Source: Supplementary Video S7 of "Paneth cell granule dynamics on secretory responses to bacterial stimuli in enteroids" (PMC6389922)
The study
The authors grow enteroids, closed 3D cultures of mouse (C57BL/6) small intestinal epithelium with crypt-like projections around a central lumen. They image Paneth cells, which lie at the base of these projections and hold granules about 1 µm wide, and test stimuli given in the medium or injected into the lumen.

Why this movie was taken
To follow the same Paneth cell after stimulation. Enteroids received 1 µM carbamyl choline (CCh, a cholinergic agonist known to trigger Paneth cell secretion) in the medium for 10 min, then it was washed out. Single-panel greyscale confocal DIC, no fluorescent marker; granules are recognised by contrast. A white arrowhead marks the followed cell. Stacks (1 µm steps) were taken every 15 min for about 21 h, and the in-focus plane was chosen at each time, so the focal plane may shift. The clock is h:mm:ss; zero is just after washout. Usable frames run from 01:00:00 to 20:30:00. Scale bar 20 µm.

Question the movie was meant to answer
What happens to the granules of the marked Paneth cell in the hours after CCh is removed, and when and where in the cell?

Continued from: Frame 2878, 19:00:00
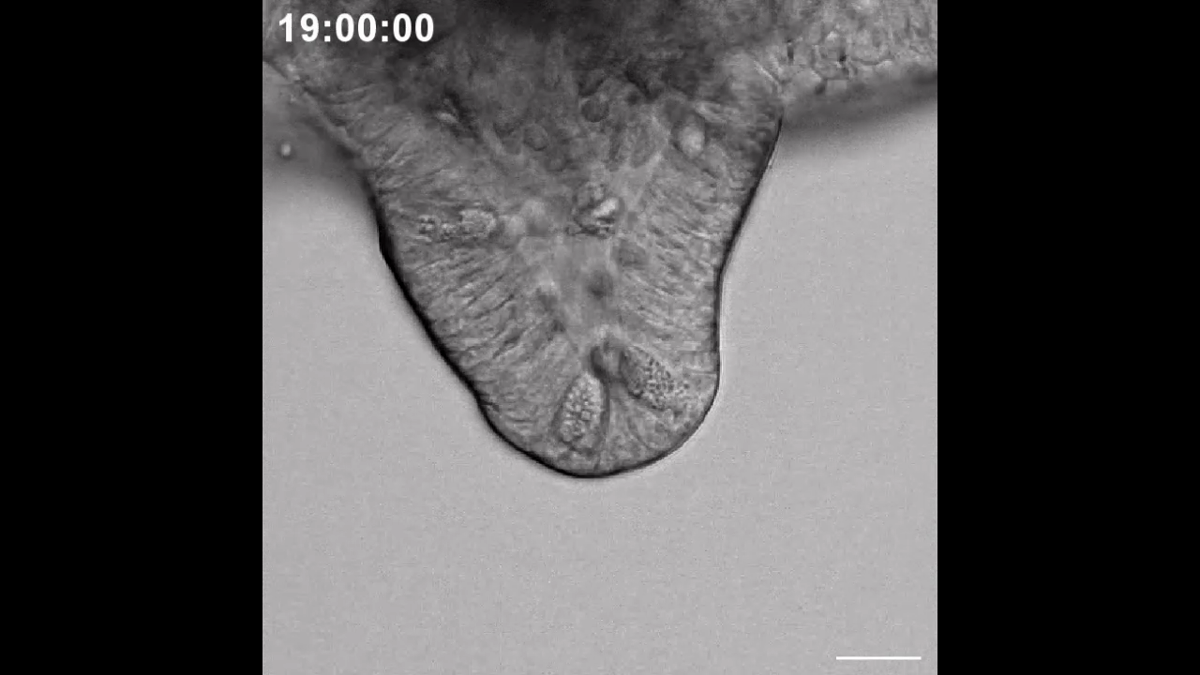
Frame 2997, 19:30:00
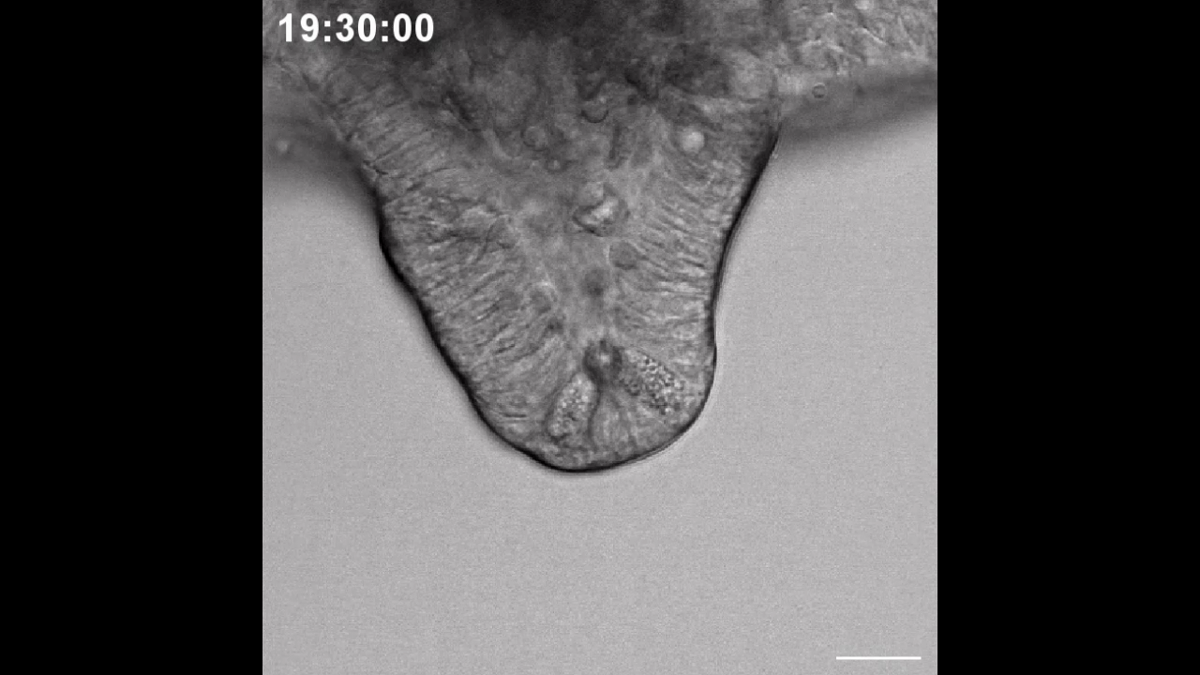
The marked Paneth cell keeps its full store and spreads its coarse granules more evenly along it, without a clear net gain. At 19:00 close-packed fine granules lead into a looser basal group. By 19:15 the basal granules draw into a compact edge, and at 19:30 distinct granules run in a broad column from the apex to the basal end, with total length about the same or slightly shorter. Granules of the same pool repacking would explain this as well as new cargo from the Golgi; the plane also shifts, as the higher cell's granules, blurred at 19:15, are lost by 19:30.

Between the two basal Paneth cells' apices, the dark structure becomes a ring about 8 µm across with a bright centre. It could be the lumen's narrow end ringed by converging apices, which would support that earlier reading, or a rounded body or secreted material. The marked store shows no matching loss, so discharge is not supported. The base neighbour's oval looks narrower and fainter, but remains granular, probably because the plane changed.

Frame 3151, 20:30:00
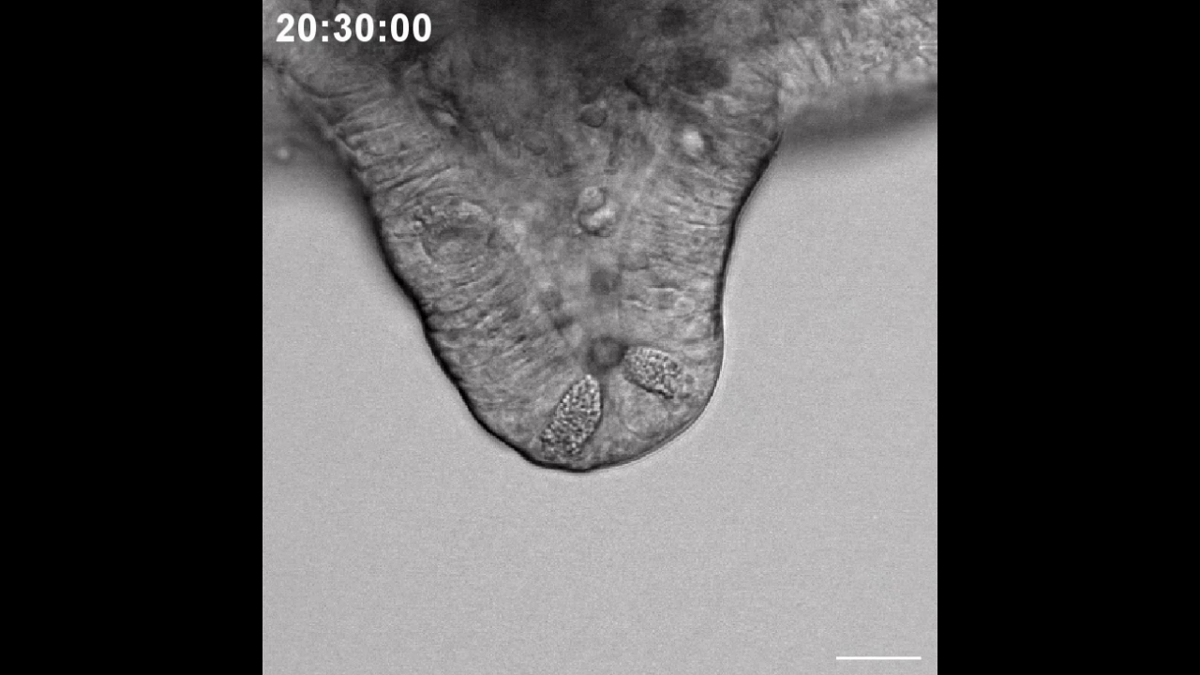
The marked Paneth cell still holds a well-packed store 20.5 hours after washout, now short and compact with a blunt apical end rather than a tapered neck. Its loose basal granules drop out between 20:00 and 20:30, leaving a sharply bounded oval about 16 to 17 µm long, down from about 20. Granules gathering toward the lumen would fit, as would some loss. However, the neighbouring oval store widens and fills to about 21 µm by 20:15, too fast for new synthesis, so a plane shift contributes to both. The marked store covers about 120 µm² in this plane, close to the apical cluster plus basal trail at 01:00 and well below its mid-movie size. The increases I read as refilling at 11:30 and 14:00 therefore do not establish a lasting net gain, although the granules that remain now sit in one compact pool beneath the apex instead of a cluster with a thin trail.

The ring between the two apices persists as a smoother, darker round body, so a lumen end or secreted material remains possible, with no clear discharge linked to it. The higher cell's granules pack into an oval at 20:15, then arc over a large rounded profile by 20:30, perhaps an adjacent cell entering the plane. The marked cell shows retention and repacking, without visible loss or replacement.

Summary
Paneth cells in the crypt-like bud make antimicrobial proteins in their basal ER, package them in the Golgi and store them as granules beneath the lumen. Cholinergic signalling is known to trigger release. One hour after CCh washout, the marked cell still held an apical cluster about 15 µm long and a thin basal trail, about 25 µm in all. From about 03:00 to 09:15 its in-plane granule area stayed near 90–115 µm², first as a cluster with a fainter basal group, then from about 06:30 as one column. The store widened basally by 11:30, filled apically at 14:00 and stayed largest, about 170–190 µm², until 16:00, then packed into a blunt oval of about 120 µm² by 20:30. Granules repeatedly loosened, separated and regrouped, and neighbouring Paneth cells did so without synchrony. No later large discharge, cell loss or replacement of the marked cell was seen. Around these cells the bud remodelled but stayed continuous, its side bulge merging into a longer wall. Plane shifts account for some apparent filling and emptying, and the granular oval below the old position of the base neighbour from 19:00 may be the same cell or a second Paneth cell.

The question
Partly. The marked cell retained granules and probably regained some between about 09:45 and 14:45. Granules first spread on the basal side (09:45–11:30), then a broader apical region filled (14:00–15:15), as expected for cargo leaving the Golgi and joining the store. The apical step is the stronger evidence, because the larger area persisted for about three hours, but most of it appeared in 15 minutes together with a focus change. The final store exceeds the 03:00–06:00 store only slightly and about equals the cluster plus trail at 01:00, so a lasting net gain is unproven; the clearest end change is that the granules form one compact apical pool. In the paper's movie of a stronger 10 µM CCh stimulus, granules leave within minutes and one cell is left with a peripheral remnant around a clear space. The marked cell shows no such clear space at 01:00, so it had either released little or already refilled its apex. Without a pre-CCh frame, full volumes or traceable granules, the movie cannot show the amount secreted, complete recovery or direction of movement.

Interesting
1. The higher Paneth cell moves away from the bud tip, from about 47 µm at 01:00 to 54 µm at 12:30 and 66 µm at 20:30, while the marked cell stays near the base. New cells may be elongating the wall between them. Moderately sure, if it is the same cell. Test with nuclear and Paneth reporters, EdU and proliferation block.

2. The marked cell often holds fine, close-packed granules apically and coarser, looser ones basally (14:45, 15:15, 19:00). This could reflect maturation or condensation, though focus could mimic it. Low confidence. Test with pulse-labelled granule cargo and electron microscopy.

3. The angle between the two basal stores swings rather than opening steadily: about 20° at 01:00, 45° at 09:15, 25° at 14:45, then 60° at 19:00 and about 85° at 20:30, with non-granular cells between their bases at the end. Intervening cells, perhaps stem cells, could be expanding or dividing there, or the late oval may be another Paneth cell. The late widening is clear; the cause is a guess. Test with an Lgr5 reporter, membrane label and full 3D tracking.

